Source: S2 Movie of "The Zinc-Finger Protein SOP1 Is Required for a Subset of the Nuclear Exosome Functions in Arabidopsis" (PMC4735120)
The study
The authors start from Arabidopsis thaliana seedlings with a splicing-defective allele of PAS2, a gene needed for fatty acid elongation, and study genes recovered in a suppressor screen. Two of these encode SOP1, a zinc-finger protein, and HEN2 (SOP3), an RNA helicase known to work with the nuclear exosome, an RNA-degrading complex. They ask whether and how SOP1 is involved in nuclear RNA quality control.

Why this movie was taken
To follow the two proteins over time in the same living cells. Root epidermal cells of plants stably co-expressing HEN2-GFP (green) and SOP1-RFP (red) are imaged by confocal microscopy; roots were 7 days old. Left panel: HEN2-GFP. Middle: SOP1-RFP. Right: overlay, yellow where green and red coincide. One image every 15 s for about 10 min; the printed clock runs from 0 to 585 s. No scale bar is visible, and the genetic background of this line is not stated.

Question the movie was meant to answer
Where are SOP1 and HEN2 in these cells, how do their distributions compare, and do they change or move over time?

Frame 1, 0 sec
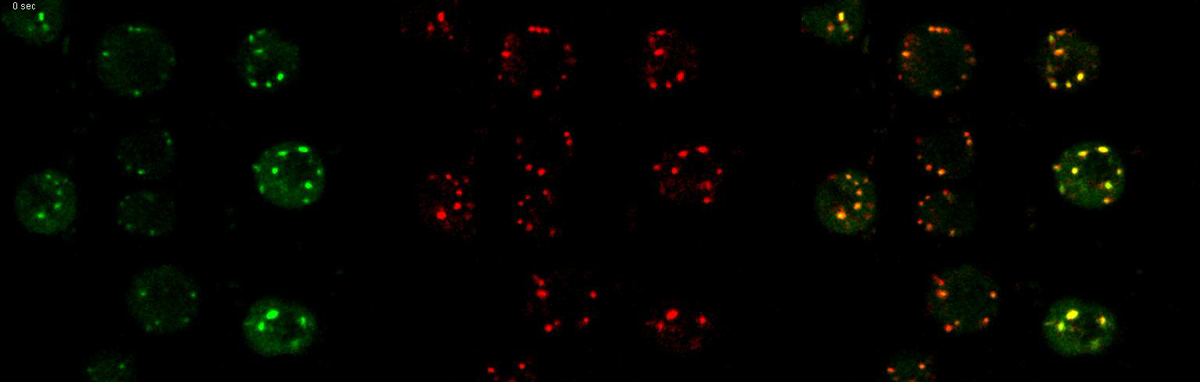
HEN2 and SOP1 are both concentrated inside the nuclei of these root epidermal cells, and they share many of the same small bodies. From other work, HEN2 is a nucleoplasmic helicase related to MTR4 that helps deliver RNAs, such as misprocessed or incompletely spliced transcripts, to the nuclear exosome, which degrades them from the 3′ end. SOP1, a zinc-finger protein, might help this machinery select its targets. Both genes emerged as *pas2* suppressors, presumably because losing either one spares some PAS2 transcript from decay.

At time zero HEN2-GFP occupies two pools: a diffuse one through the nucleoplasm and a concentrated one in several bright foci per nucleus. Both largely spare a darker interior region, probably the nucleolus. SOP1-RFP is far more confined to foci, with only a faint nucleoplasmic haze in some nuclei. Most SOP1 foci coincide with HEN2 foci, but the proportions differ between cells: HEN2 is strong in some nuclei, while in others its foci are weak beside prominent SOP1 ones, perhaps reflecting unequal expression.

Sharing a body does not prove binding, nor that RNA is degraded there; the foci could equally store proteins or hold RNA. The time series will test whether these bodies persist, move, or exchange partners.

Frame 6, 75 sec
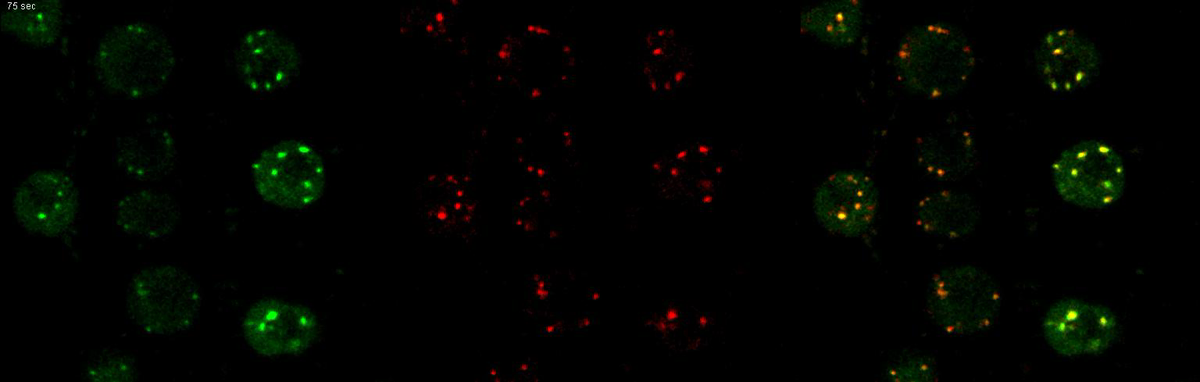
The HEN2–SOP1 bodies behave as persistent nuclear compartments over this first 75 s. Nearly every prominent focus can be followed from image to image, keeping its neighbours and its place around the dark interior, and I see no clear fusion, splitting or exit from a nucleus. The small wobbles suggest bodies caged by surrounding chromatin or tethered to it, rather than roaming the nucleoplasm. A stable body can still turn over its molecules within seconds, which only photobleaching recovery would reveal.

SOP1-RFP dims gradually in most nuclei, the weaker foci nearly fading out, while HEN2-GFP changes much less. If the bodies were releasing SOP1, its nucleoplasmic haze should rise, but it fades too, so RFP bleaching is the likelier cause, perhaps with slight focus drift. Shared foci that now look richer in HEN2 therefore need not have changed composition.

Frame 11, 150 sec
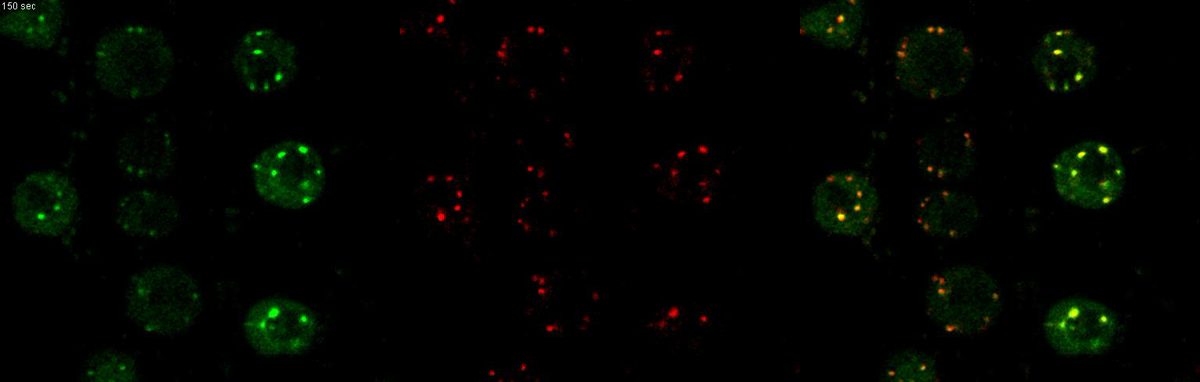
The HEN2-SOP1 bodies stay put for another 75 s, which strengthens the view that the nucleus holds them in place. In the strongly HEN2-expressing nuclei, each prominent shared focus keeps its position beside the dark interior. The clearest motion is local: in the lower weakly expressing nucleus, a cluster of SOP1-rich foci shifts its spacing slightly, and neighbours draw together and part by about a body's width. That fits confined jostling within chromatin, or slight focus drift; I see no lasting fusion.

In several weakly expressing nuclei the bodies lie close to the nuclear edge, so they are not all arranged around the nucleolus. Outside the nuclei, faint specks in the HEN2-GFP channel mostly hold their places from image to image, and some line up as strands leading away from a nucleus. They are probably organelles or cytoplasm in strands around the nuclei. A few also show weak signal in the SOP1-RFP channel, so autofluorescence is likelier than exported HEN2.

SOP1-RFP dims little further, and neither protein visibly redistributes between foci and nucleoplasm.

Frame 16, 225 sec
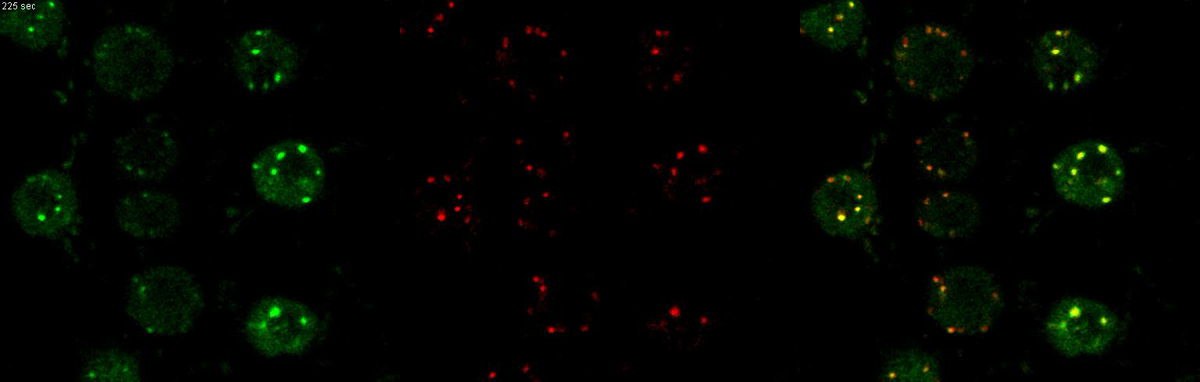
The strongly HEN2-expressing cells still hold most of their shared bodies in a fixed arrangement: the prominent HEN2-SOP1 foci keep their neighbours around the dark interior for another 75 s, with no fusion or splitting. These bodies have now outlasted almost four minutes of jostling, so they look more like lasting compartments than brief encounters between the two proteins. One exception is the second-largest body in the lowest of these nuclei, which weakens in both proteins, as a body leaving the optical section would.

The weakly expressing nuclei are less steady. In the lower one, the HEN2 focus at one edge sinks almost into the nucleoplasmic haze while SOP1 still marks that site. HEN2 might be leaving while SOP1 stays, but such faint HEN2 foci flicker between images. In the uppermost of these nuclei, the SOP1 foci at the rim change spacing and brightness, and extra ones become visible. A slight change in the optical section probably explains much of this, so I would not call it assembly or loss.

Outside the nuclei, the specks and strands mostly keep their places but become brighter and more numerous in the HEN2-GFP channel. Their staying put argues against rapid streaming past these nuclei.

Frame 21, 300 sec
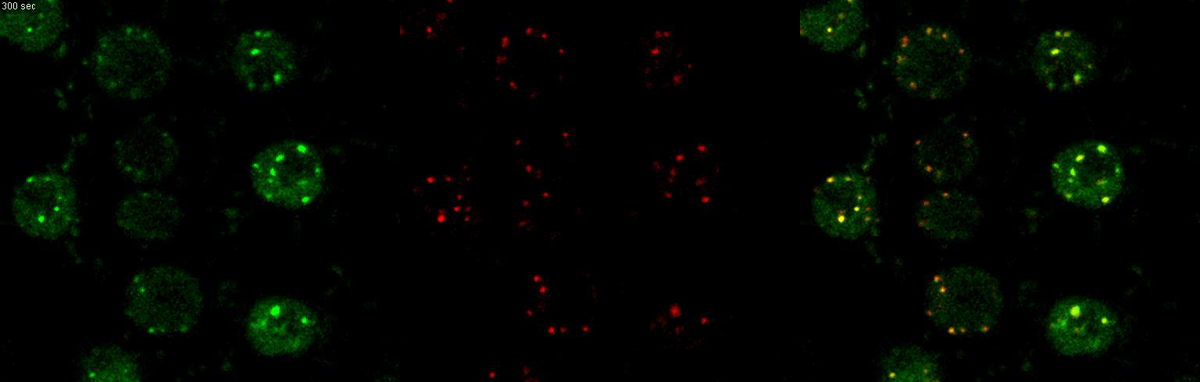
The HEN2-SOP1 bodies have now lasted five minutes. In the strongly expressing nuclei, the major shared foci keep their arrangement around the dark interior, with no clear fusion or splitting, which again fits bodies confined by chromatin.

The minor bodies change more. In the brightest HEN2 nucleus, one peripheral focus dims while a small one becomes visible beside a stable neighbour. In the lower weakly expressing nucleus, SOP1 nearly fades from the rim nearest the strongly expressing cells, while a third shared focus shows up between the two along the bottom edge, carrying weak HEN2 as well as SOP1. Small bodies drifting through a thin optical section would produce these gains and losses; assembly and dissolution remain possible, but a single plane cannot separate them.

The HEN2 signal in the nucleoplasm is rising. In the strongly expressing nuclei the haze is some 14–20% brighter than at 225 s, and the strands outside the nuclei brighten too, while SOP1 shows no such rise. HEN2 leaving its bodies is one possibility, but the major HEN2 foci do not dim to match. A gain in autofluorescence, or a change in depth or GFP brightness, could also do it.

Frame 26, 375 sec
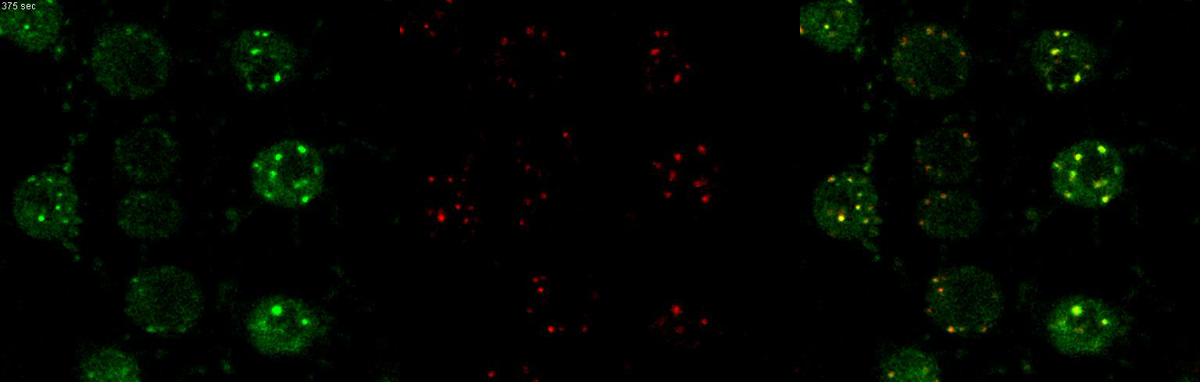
The nuclei keep their major HEN2-SOP1 bodies through 375 s, while smaller ones come and go in both proteins. In the brightest HEN2 nucleus, an elongated focus beside the dark interior sharpens from a faint smear around the middle of the interval and then persists. SOP1 already marked that region and now takes a similar elongated form. This could be two close bodies or one stretched one; fusion is not resolved.

In the uppermost weakly expressing nucleus, HEN2 foci at the rim sink into the haze as their SOP1 partners dim. In the lower one, the middle focus along the bottom edge flickers: its SOP1 falls by more than half, recovers by 360 s, then weakens again. That is the behaviour of a small body moving in and out of the section, not of one being dismantled. Meanwhile, the upper strongly expressing nucleus shows its peripheral HEN2 foci more clearly. Such opposite changes among neighbouring cells argue against a shared response, and probably reflect small bodies or whole nuclei shifting through the optical section, with RFP bleaching adding to the SOP1 loss. The HEN2 haze, which had been rising, stays about level.

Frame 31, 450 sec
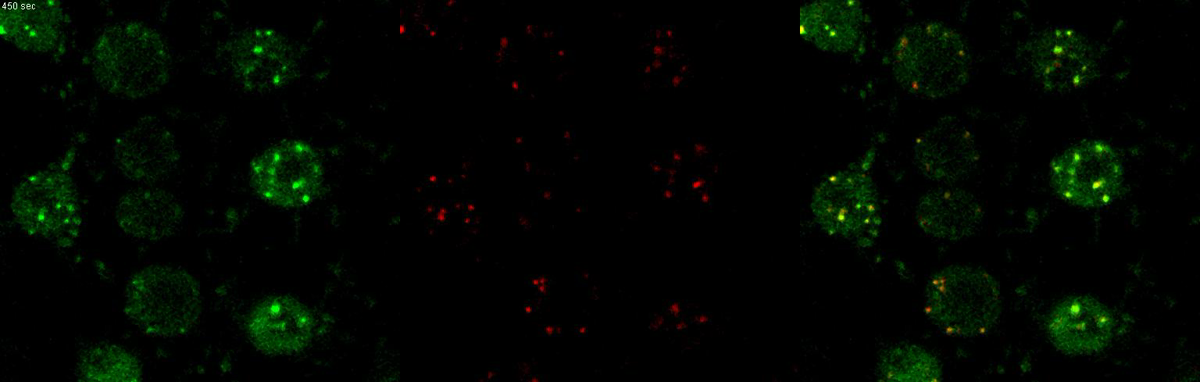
The nuclei still hold shared HEN2-SOP1 bodies at 450 s, but even prominent ones now vary, and at 420 s the SOP1 pattern shifts by one step in every nucleus. Independent cells changing together points to the tissue moving through the optical section. In the lowest strongly expressing nucleus, the largest body shrinks from about 405 s in both HEN2 and SOP1, while smaller foci around the dark interior become easier to see. In the brightest HEN2 nucleus, the body at the far side of the dark interior loses much of its SOP1 and some HEN2 at the same time. Paired loss fits bodies sinking out of the section better than selective release of one partner, though partial dissolution cannot be excluded.

Not all SOP1 is declining. The elongated body in the brightest HEN2 nucleus becomes its strongest SOP1 focus, and SOP1 brightens at the lower rim of the uppermost weakly expressing nucleus, so bleaching alone cannot explain the changes. A HEN2 focus also comes into view with SOP1 at the rim of the upper small nucleus.

In the leftmost nucleus, more peripheral HEN2 foci come into view, and from about 420 s the main body carries a dimmer companion that is still faintly visible at 450 s: probably two close bodies, not a split.

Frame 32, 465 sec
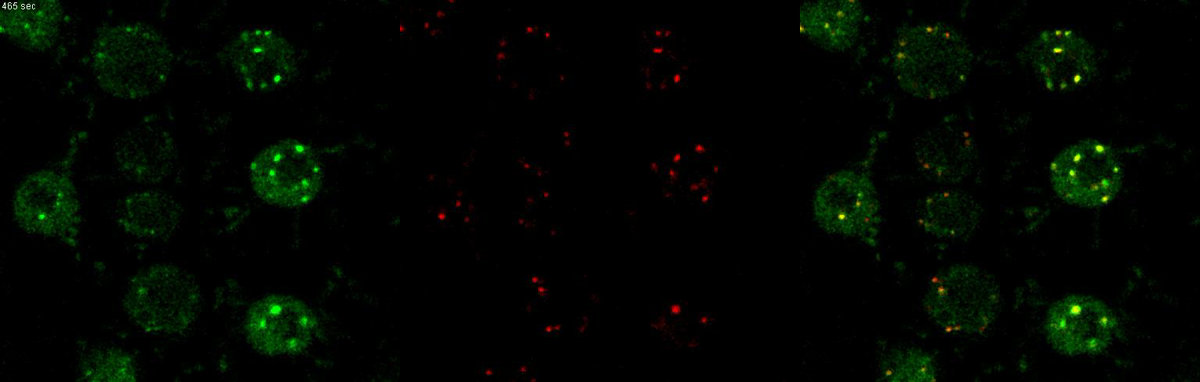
The nuclei are now probably being sampled at a different depth, one closer to where the series began, so this abrupt change most likely brings earlier HEN2-SOP1 bodies back into view and does not show them reorganising. Within a single 15 s step, focus patterns change in every nucleus, across separate cells, and the strands outside the nuclei change in the same step. In all of the nuclei the SOP1 pattern moves back toward its arrangement at time zero. The dark interior, probably the nucleolus, becomes clearer in several strongly expressing nuclei. In the leftmost one, many small HEN2 foci vanish while its main body remains beside that interior. Refocusing or a sample shift explains this better than simultaneous assembly and dissolution in independent cells.

In the lowest strongly expressing nucleus, the largest body returns with both HEN2 and SOP1, supporting the earlier idea that it had slipped out of the section and weakening the case for dissolution. In the brightest HEN2 nucleus, the elongated body gives way to smaller separate foci, which cannot be read as splitting across this jump.

The HEN2 haze does not go back with them: in the brightest nucleus it stays about a quarter above its starting level. Its rise is therefore unlikely to be only a matter of depth.

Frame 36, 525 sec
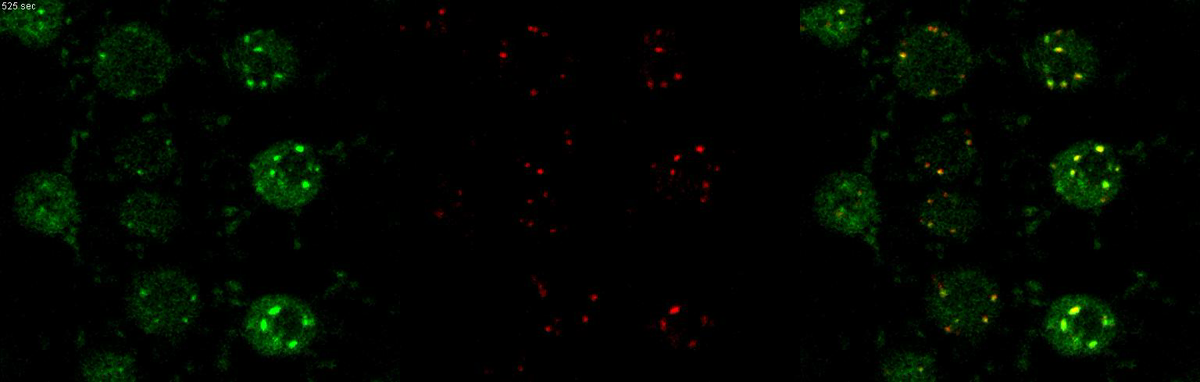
The nuclei settle into a steady view that resembles the opening one: most of the further change falls in the first 15 s, and from 480 s the major HEN2-SOP1 bodies again keep their places. The lower weakly expressing nucleus again shows two along its side facing the strongly expressing cells, and the upper small nucleus one at its lower edge, all with HEN2 and SOP1 together, at the positions they held at time zero and still present at 525 s. Bodies that return to the same sites after minutes out of sight had probably never left the nucleus; only the optical section had moved.

The leftmost nucleus goes the other way. Its main body fades in both proteins as the dark interior fills with nucleoplasmic HEN2, as expected if the section now passes above or below the nucleolus. Dissolving a body would not by itself hide the nucleolus, so this too supports a shift in depth.

In the lowest strongly expressing nucleus, the two neighbouring bodies seen at time zero are both strong again in HEN2, with SOP1 stronger in one. Their HEN2 signal is clipped at its maximum, so this does not prove different compositions. In the weakly expressing nuclei, where it is not clipped, the SOP1:HEN2 balance of several bodies has also changed with depth, perhaps because the two channels focus on slightly different planes.

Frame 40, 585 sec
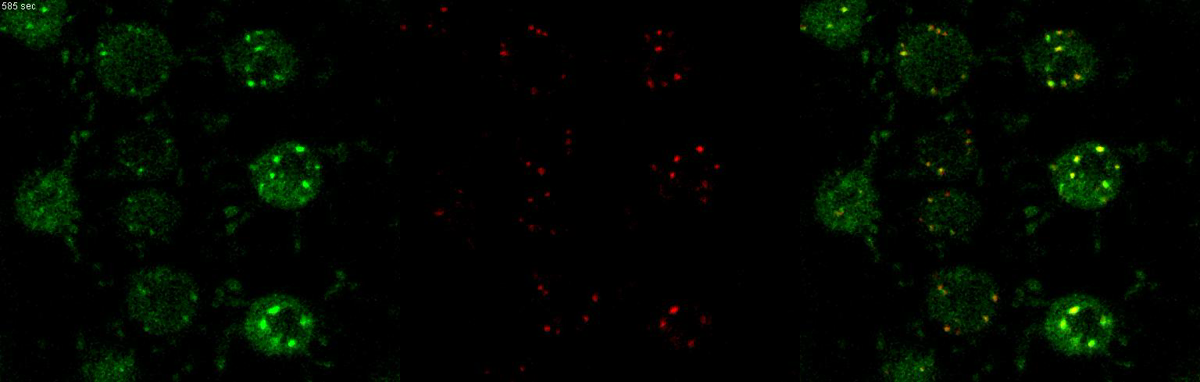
The nuclei end the series as they have mostly behaved throughout, with HEN2 and SOP1 sharing bodies that stay in place. In the brightest HEN2 nucleus, the prominent shared foci keep their arrangement around the dark interior, with no resolved fusion or splitting. The two neighbouring bodies in the lowest strongly expressing nucleus also stay put, with SOP1 still stronger in one.

In the large weakly expressing nucleus at the bottom, the two foci on the side facing the strongly expressing cells keep both proteins. One HEN2 focus near the opposite rim weakens while SOP1 there changes little, but it is close to the noise, so selective HEN2 release is not established.

The specks and strands outside the nuclei mostly keep their places this minute and go on brightening in the HEN2-GFP channel. The nucleoplasmic haze has gained as well: it is now roughly 35–70% above time zero in nearly all nuclei, strongly and weakly expressing alike, while SOP1 haze has almost gone. The gain spans nuclei and cytoplasm and does not follow the early RFP loss, so it might be rising autofluorescence or GFP brightness, or a real HEN2 shift; this movie cannot tell.

Over 585 s the major bodies therefore look durable and confined, but the images cannot show binding, molecular exchange or RNA decay within them.

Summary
HEN2 and SOP1 share small bodies inside root epidermal nuclei. HEN2 also fills the nucleoplasm, while SOP1 is largely confined to the bodies. From other work, HEN2 is a nucleoplasmic helicase, enriched in foci and kept out of nucleoli, that helps the exosome destroy incompletely spliced and other faulty RNAs (PMC4140647). SOP1 may help it select targets.

From 0 to 300 s the main bodies mostly kept their neighbours, often around a dark interior that is probably the nucleolus, with no resolved fusion or splitting. They jostled only locally, probably confined by chromatin. SOP1-RFP dimmed in foci and haze alike, by about 40% in the first 75 s, so bleaching is likelier than release. HEN2 haze instead rose slowly.

Up to 450 s the focus patterns drifted steadily away from the opening view, with a shared step at 420 s. At 465–480 s they jumped back toward it in nearly all nuclei, and many "lost" bodies reappeared at their old sites. The tissue had therefore probably drifted through the optical section and then returned. The leftmost nucleus was the exception, ending with its main body out of view.

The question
The movie answers clearly where the proteins are: both are nuclear, and most SOP1 foci coincide with HEN2 foci, about 54 of 69 at time zero against 15 expected by chance placement. Their distributions overlap without being identical, because HEN2 has a large nucleoplasmic pool and the proportions vary between cells.

It answers only partly whether they change. Major bodies persist and stay nearly in place, best seen in the brightest HEN2 nucleus from 0 to 585 s. Drift in depth and bleaching obscure assembly, dissolution and slow exchange, and the cause of the rising HEN2 haze is unknown. Colocalisation supports a shared compartment, but does not show binding, molecular exchange or RNA decay.

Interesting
1. Neighbouring cells differ in HEN2:SOP1 balance: the middle column of nuclei has weak HEN2 but distinct, often peripheral SOP1 foci. This could reflect cell-file identity or transgene expression. The pattern is clear, its cause unknown. Native-promoter lines with hair and non-hair cell markers, and z-stacks, would test it.

2. Bodies within one nucleus seem to differ in SOP1:HEN2 balance, but in several weakly expressing nuclei that balance changed as the section drifted and largely returned after 480 s. The two channels may focus at slightly different depths, or each protein may fill a different part of a body. Confidence in distinct kinds of body is low; the brightest HEN2 foci are clipped. Two-channel z-stacks with beads to align the channels, and RNA FISH for exosome targets, would help.

3. HEN2-GFP signal grows outside the bodies: nucleoplasmic haze gains roughly 35–70% in nearly all nuclei, and strands outside nuclei emerge from near darkness, mostly staying in place. Some strands first carried faint RFP-channel signal, which faded. This could be HEN2 leaving bodies or nuclei, but major HEN2 foci do not dim to match, so rising autofluorescence or GFP brightness is likelier. Confidence in export is low; untransformed roots, fixed settings and spectral imaging would decide.

